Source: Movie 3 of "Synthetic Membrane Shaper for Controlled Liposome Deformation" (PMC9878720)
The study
The authors make cell-free, micrometre-sized liposomes by letting water-in-oil droplets sink through an oil/water interface into a hyperosmotic outer solution. Small DNA nanostars with cholesterol-linked oligonucleotides bind the membrane and are meant to control liposome shape, so that protein binding to membrane necks can be studied.

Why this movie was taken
It is part of the characterisation of stomatocytes, the shape in which an inner vesicle lies within an outer one and a neck joins the two membranes. This liposome was prepared with the membrane shaper; for stomatocytes the DNA is put in the inner solution. There are no cells and no added protein. One spinning-disk confocal plane is shown; yellow is lipid fluorescence. Images were taken at 1 per second; the file has many repeated frames, so its playback time is not real time. No clock or scale bar is seen in the first and last frames. An author-added arrowhead marks a position of interest. The nearly black last frame may be a video fade; this is not stated.

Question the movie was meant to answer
What can confocal imaging of the lipid show about how the inner and outer membranes are arranged and connected?

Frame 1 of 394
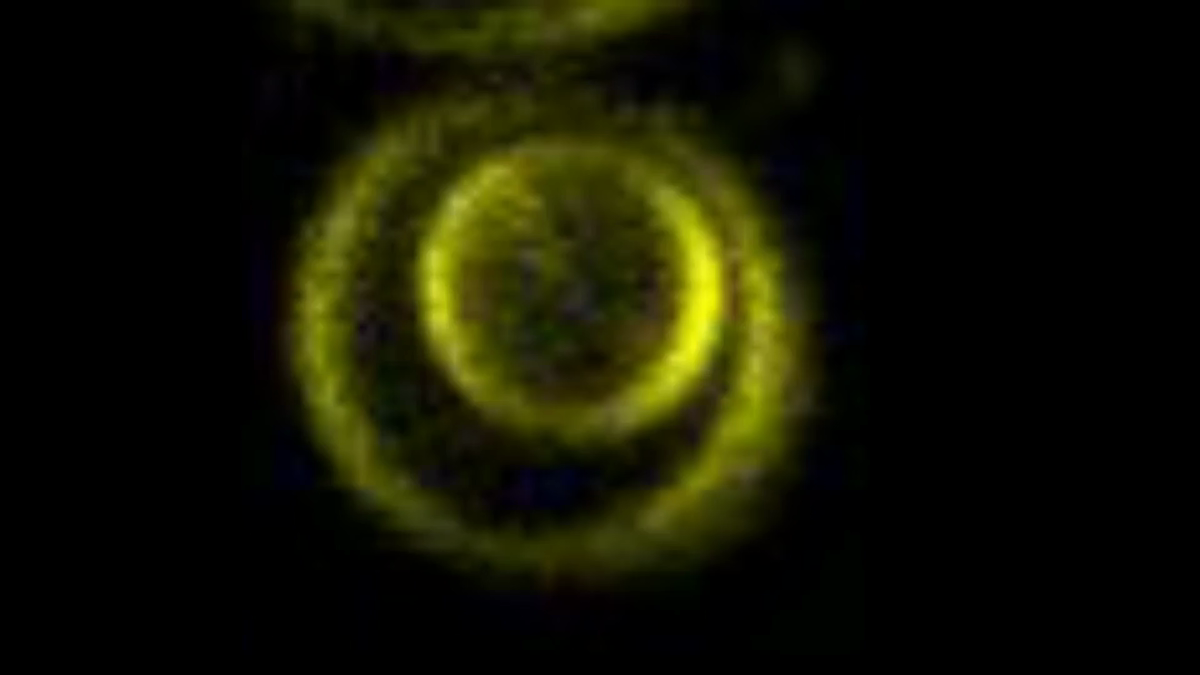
The system is a cell-free liposome whose lipid bilayer appears to have folded into a stomatocyte. Water leaves the liposome into the hyperosmotic outer solution, so membrane area exceeds what is needed to enclose the remaining volume, and the spare bilayer can fold inward. DNA nanostars, anchored by cholesterol-linked oligonucleotides to the lumen-facing leaflet, probably favour bending toward the DNA side and so help stabilise this invagination. In a true stomatocyte the two membranes are one continuous bilayer: the lumen and its DNA occupy the space between them, while the inner compartment holds outer solution and opens outside through a narrow neck. The movie asks whether lipid fluorescence can reveal that connection.

At the start the liposome is already deformed, with two nearly round lipid contours, one inside the other. The inner membrane sits off-centre, with only a thin gap to the outer membrane on one flank and a wide lumen on the opposite side. A dark gap still separates them at this closest flank, so no neck is resolved here. The neck may lie above or below this plane, or be too small to resolve; a fully detached inner vesicle would look the same. The inner membrane's brighter flanks need not mean more lipid, since dye orientation and focus also affect intensity.

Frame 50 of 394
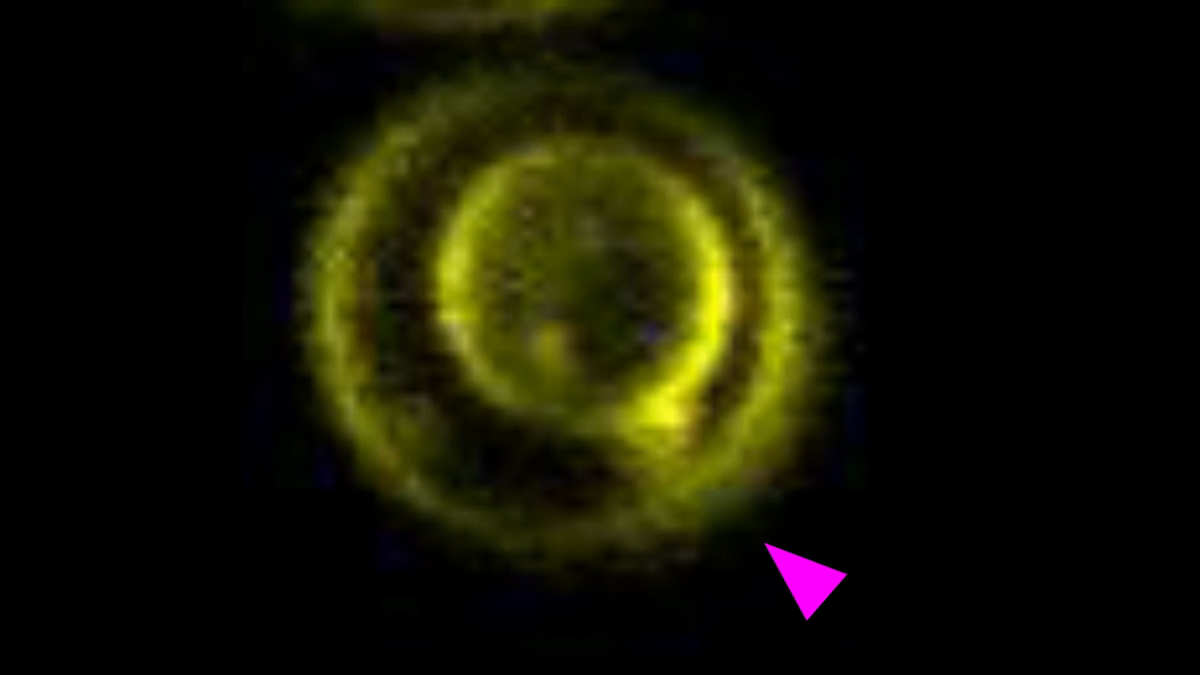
The inner membrane now appears joined to the outer one by a lipid bridge, the first direct hint of a stomatocyte neck. A bright lipid focus first appears on the inner membrane beside the wider part of the lumen, not where the two membranes lie closest. It persists, shifting slightly along the rim and drawing the round contour into a small corner. By now fainter lipid signal spans from it to the outer membrane, where the authors' arrowhead points.

Both membranes otherwise keep their size and roundness, so this is probably not new folding. More likely, an existing neck moved into the confocal plane as the inner compartment rotated or drifted. Stacked, highly curved bilayer would concentrate dye there. The lumen between the membranes and the inner compartment also show small transient lipid spots, perhaps tiny vesicles or aggregates. One of these stuck to the membrane could mimic a bridge, and lipid signal alone cannot show that the neck is open.

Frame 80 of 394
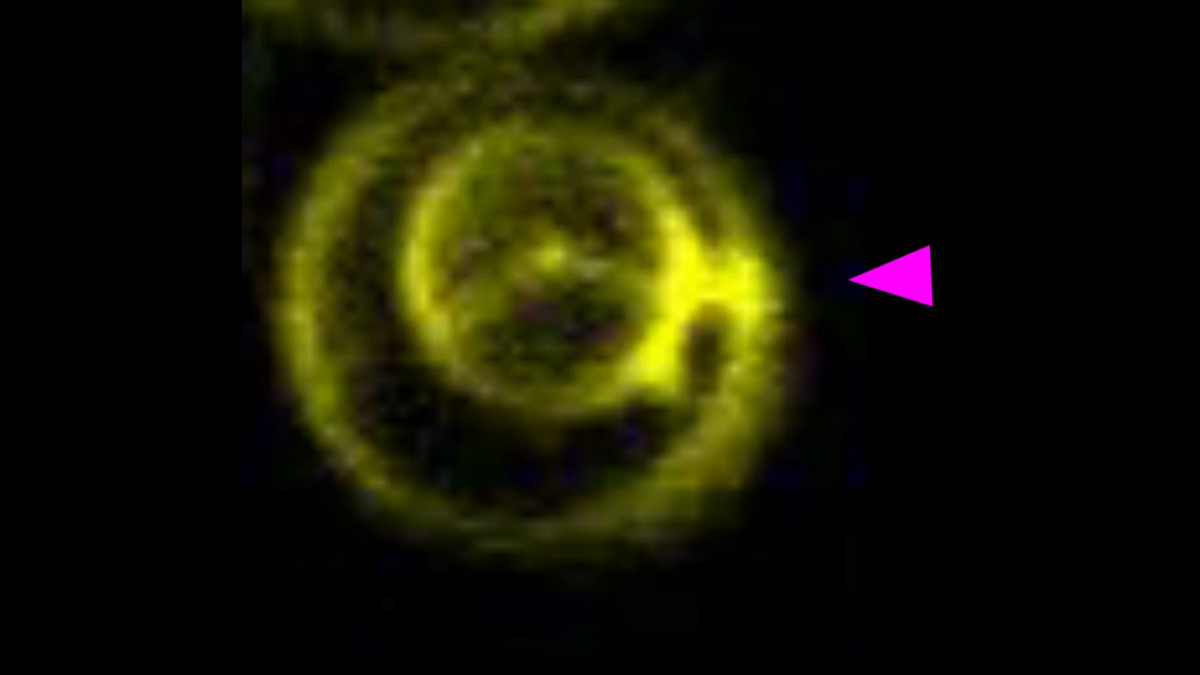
The inner and outer membranes are now linked by a continuous lipid bridge, which strengthens the case for a stomatocyte neck. The faint connection fills in, dims once, then returns bright where it meets both membranes, and it travels along the rim to the flank where the gap is narrow. Because it persists while moving, a chance overlap of out-of-focus membrane is less likely. The whole liposome may be rotating, or the neck may be sliding through the fluid bilayer; the dimming probably reflects passage through the focal plane rather than breaking and rejoining.

Both vesicles keep their size, so no large transfer of membrane or volume is evident. The bright corner I earlier treated as the foot of the bridge now appears as a separate site, with dark lumen between them, so it may be an attached bud or lipid aggregate. No open channel is resolved through the bridge, so a lipid tether without a pore remains possible.

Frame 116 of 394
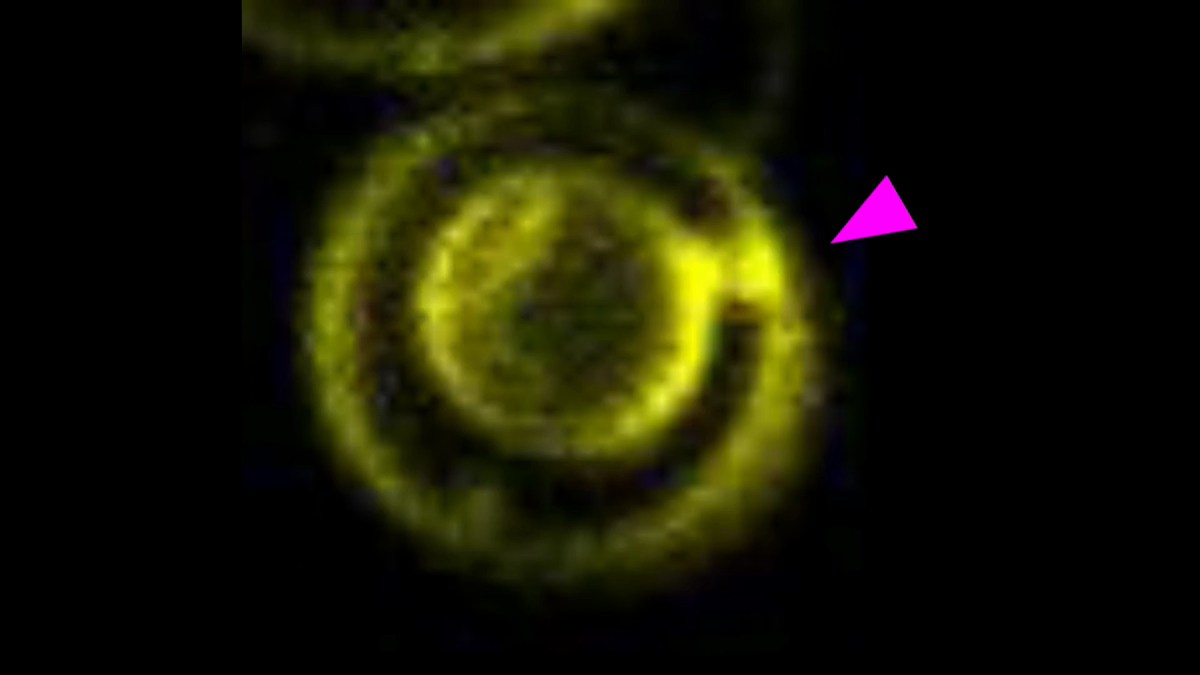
The two membranes stay joined by one short lipid bridge, as expected if a stable neck tethers the inner compartment to the outer membrane. The bridge thins and dims midway, recovers, and shifts a little farther along the rim, keeping about the same length. Dark lumen now flanks it on both sides, so the membranes are not merely pressed together. Its ends are brighter than its middle, which would suit a narrow waist flaring into both membranes, although the opening remains unresolved.

The separate bright site on the inner membrane moves away from the bridge, then blends into the rim. This supports treating it as a different structure, probably a bud or aggregate that spread out or left the focal plane. A faint lipid strand crosses the inner compartment briefly, and a lipid patch later lies along its far side; these could be internal membrane or tilted membrane from another plane. Neither vesicle clearly changes size, so the neck's movement probably reflects rotation or sliding through fluid bilayer, without remodelling of the whole shape.

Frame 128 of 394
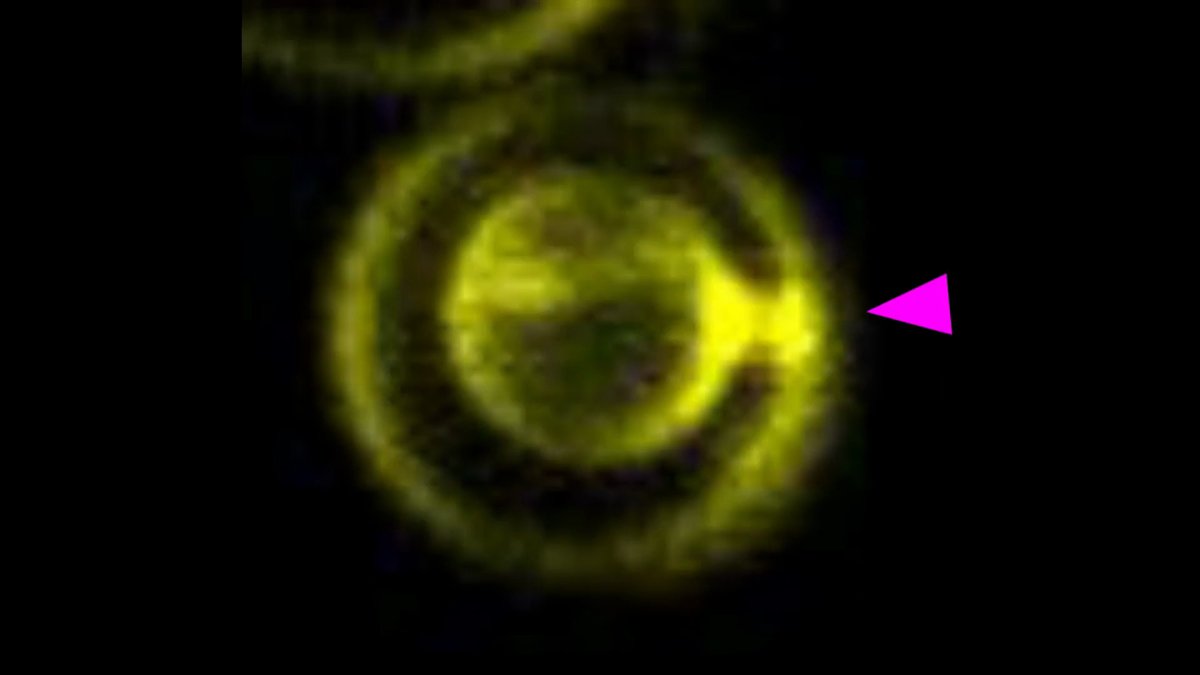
The neck keeps holding the inner compartment to the outer membrane while its position turns back along the rim by roughly 15-20°, opposite to its earlier travel. Its middle dims partway through, though it stays at least as bright as the ordinary inner rim, then refills by this frame. The two bright ends stay facing each other throughout, so a narrow waist slipping partly out of focus is far more likely than scission and refusion.

The neck now flares into both membranes, most broadly on the inner one, as expected where one continuous bilayer curves through a saddle-shaped junction. Overlapping membrane could exaggerate this width, and no open pore is resolved.

The lipid patch inside the inner compartment fades, returns as a broad band, and its edge then swings in the same sense as the neck. This modestly favours the inner compartment rotating with its neck over the neck sliding alone, although the patch also changes shape. Both vesicles keep their size, so the stomatocyte shape itself appears stable.

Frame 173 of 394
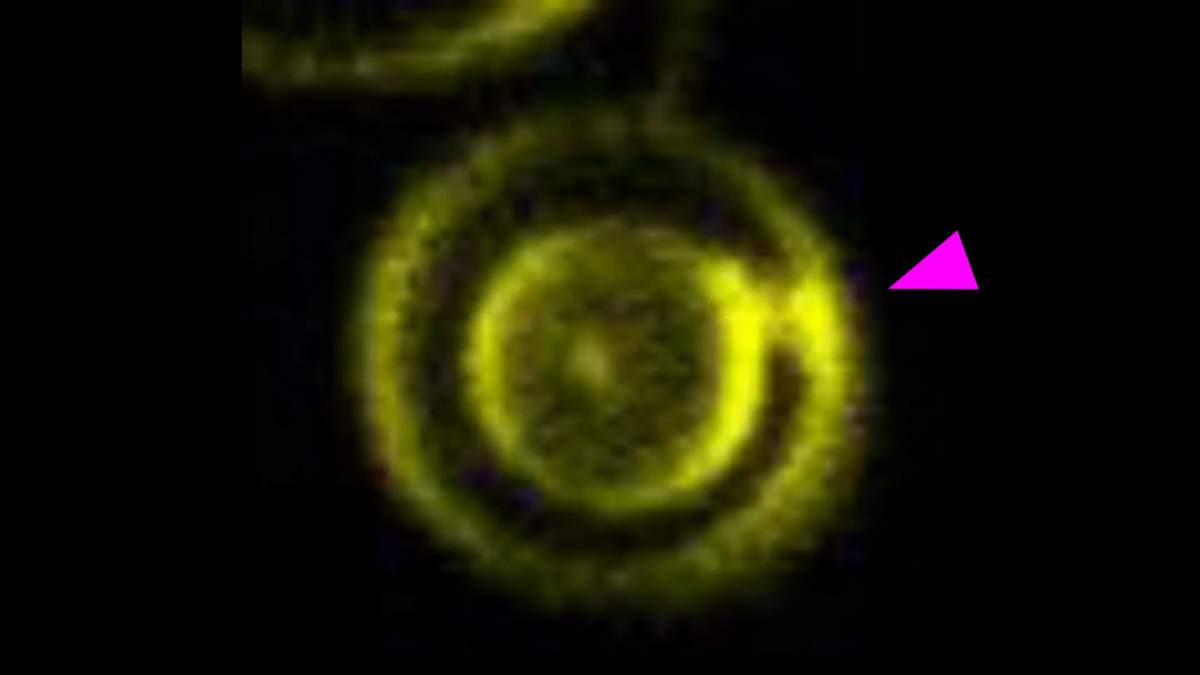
The neck stays attached while wandering along the membranes, which suits a stable junction moved by thermal agitation. It turns round again and swings about 40° along the rim within roughly five seconds, past its earlier limit, then reverses and drifts some 30° back over the next ten. Repeated reversals argue against steady, driven rotation; random turning of the liposome, sliding through fluid bilayer, or weak flow could all produce them. The bridge looks short and thick near the turning point, then narrower and dimmer in its middle, again with bright ends, so tilt or focus is likelier than a change in neck width.

The inner compartment's lipid patch first moves in the same sense as the neck, and a strand reaches from it across the compartment toward the neck's inner foot. The patch keeps going after the neck reverses, then fades, and only a small central spot is left. It is probably loosely held or free internal lipid, so my earlier use of it as evidence that the inner compartment rotates was too strong.

The whole liposome drifts away from its neighbour with both membranes keeping their size and the inner compartment carried along, as a tethered stomatocyte would.

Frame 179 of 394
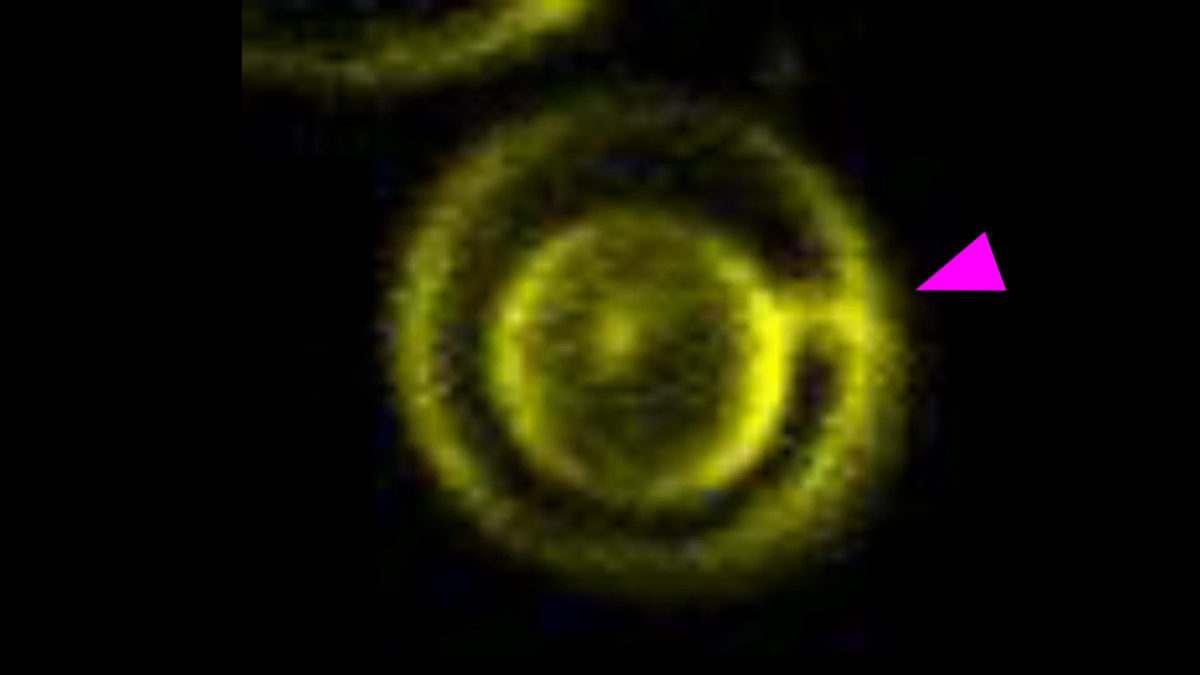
The neck is behaving like a flexible tether, holding the two membranes together while they shift relative to each other. It first fills in as a thick, bright bridge, with the inner membrane drawn into a corner at its foot. It then resolves into a thin, nearly straight strand, bright along its length and flaring into the outer membrane. This is the clearest evidence so far for continuous membrane, probably because the neck now lies along the confocal plane. The corner could be tension on the bilayer or the flared foot seen at a tilt.

The outer membrane moves farther than the inner one, so the lumen widens at the neck and narrows opposite. The inner compartment is therefore carried along only loosely, and the neck looks somewhat longer. Real thinning is possible, but its width is near the optical limit and no pore is resolved.

A faint external strand touching the outer membrane disappears, leaving a speck nearby. It may be a lipid tether that detached or left focus.

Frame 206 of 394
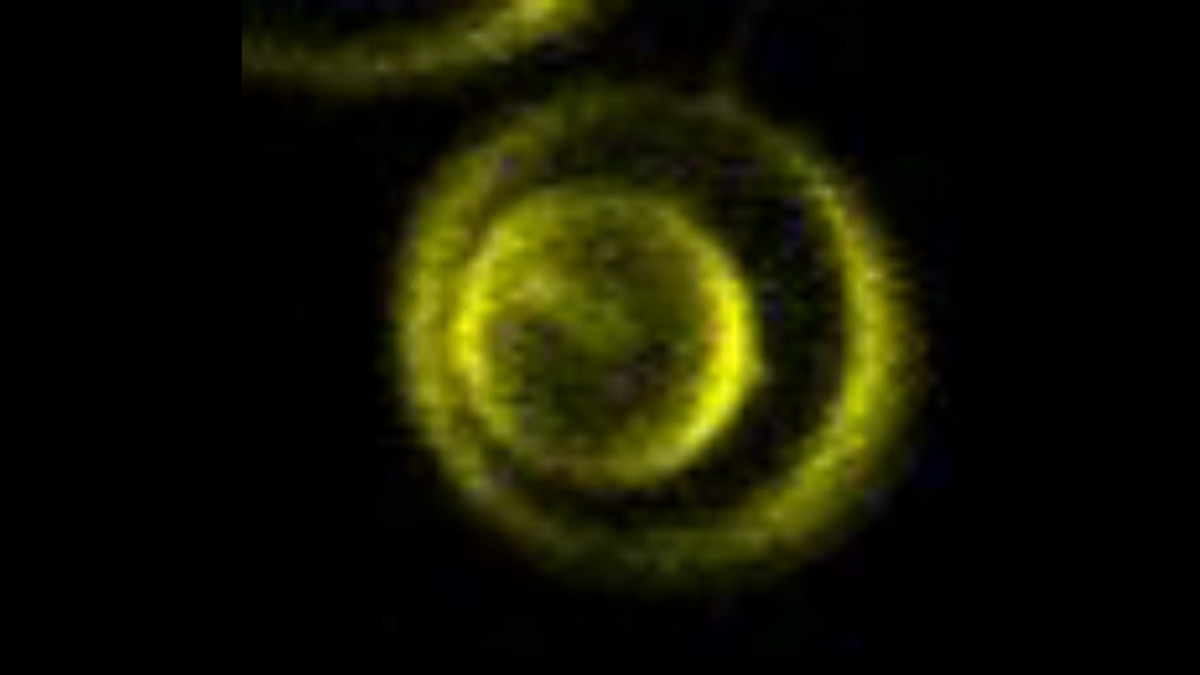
The two membranes lose their visible connection, most likely because the neck has left the confocal plane. The bridge first dims in its middle, leaving a bright foot on the outer membrane, then disappears. The inner compartment shifts away from that flank without clearly changing size, so the lumen widens there and narrows on the opposite side. A neck tilted above or below this plane could permit that, but scission would also free the inner compartment, and one plane cannot exclude it.

A bright cone then appears farther along the inner membrane, moves partway back and shrinks to a nub. It could be the neck's inner foot cut obliquely, the earlier bud or aggregate returning, or the remnant of a broken tether; no matching outer foot is seen.

The lipid spot inside the inner compartment wanders widely and blurs into a faint band, consistent with mobile internal lipid. The external strand is visible again on the outer membrane, making focus loss likelier than the detachment I suggested.

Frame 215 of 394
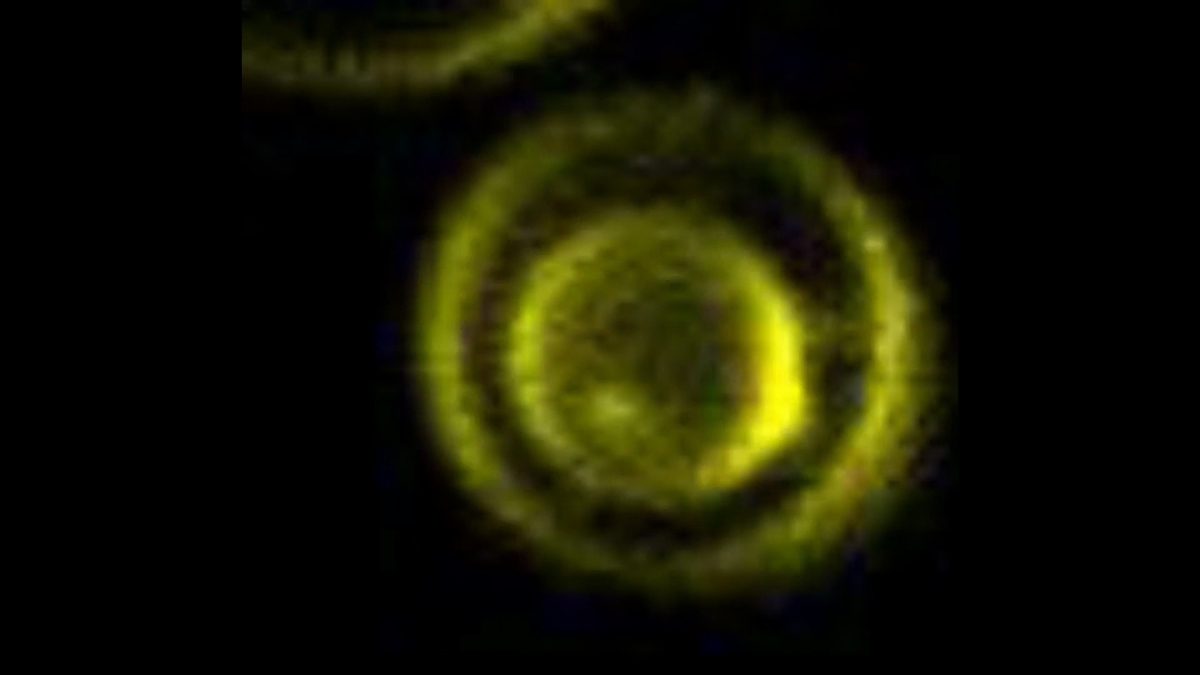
The inner compartment swings back toward the flank where the neck was last seen, so its earlier retreat was not the start of a steady separation. It moves farther than the outer membrane and sits nearly centred, narrowing the lumen on that flank and widening it opposite. A slack, out-of-plane neck would allow this, but so would a freed inner vesicle jostled by thermal motion or flow.

The small nub gives way to a bright, angular corner pointing into the lumen, which then flattens into a thick arc of the inner membrane. Such a quick change and loss suits a neck foot or bud tilting through the focal plane better than lasting remodelling. Only faint haze crosses the lumen, away from the corner, so the connection is still unproven.

The internal lipid band condenses into a spot and moves along the compartment, still behaving as mobile lipid. The external strand fades, returns and fades again, further favouring focus changes over detachment. Neither vesicle clearly changes size.

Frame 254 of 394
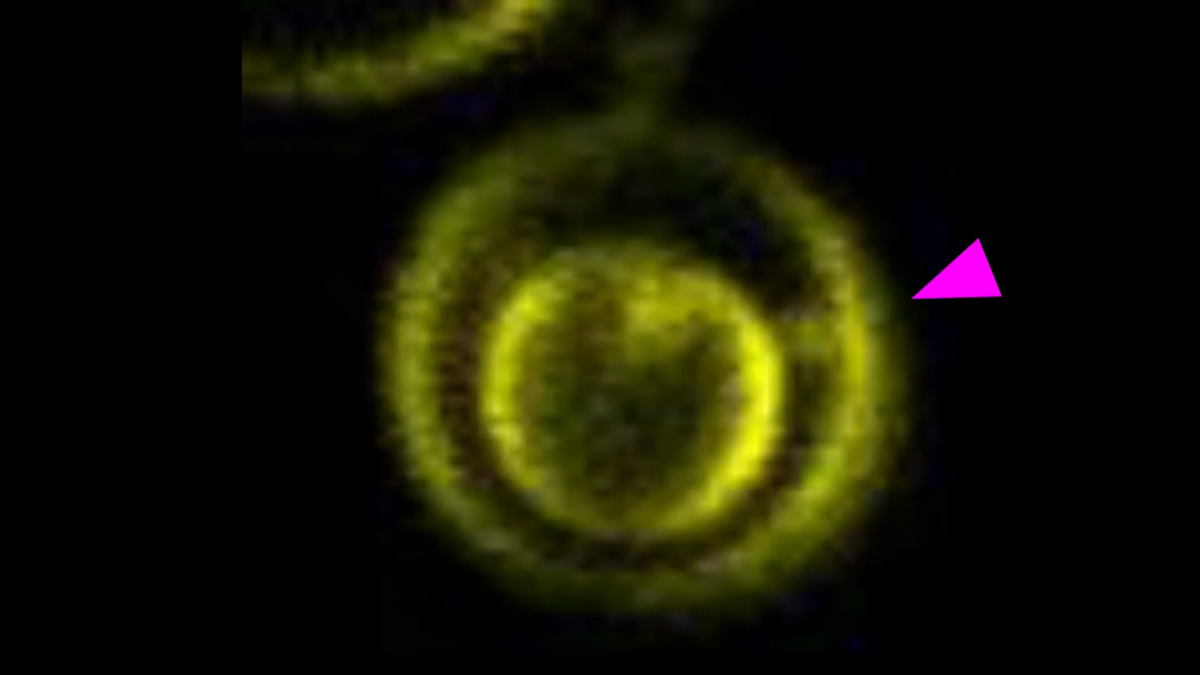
The neck reappears and again links the inner compartment to the outer membrane, so its absence, roughly ten seconds long, was most likely loss of focus, and the scission I left open is now unlikely. A bright bridge returns early, in line with the faint haze seen just before and some 40° along the rim from the earlier angular corner. The haze was therefore probably the neck tilting back into view, while the corner is better explained by a separate bud. Refusion of a freed vesicle is possible but would be a less simple explanation.

The bridge then shows two bright feet and a dimmer waist, as a saddle-shaped junction would, and drifts gradually along the rim. It ends as faint haze across the lumen, probably tilting out of the plane again. No pore is resolved, and both vesicles keep their size.

The internal lipid spot roams, elongates and fades; a wedge of lipid now lies against the inner membrane, perhaps the same material lodged there or membrane tilted into view. The external strand also returns, broader, on the outer membrane, so it had not detached.

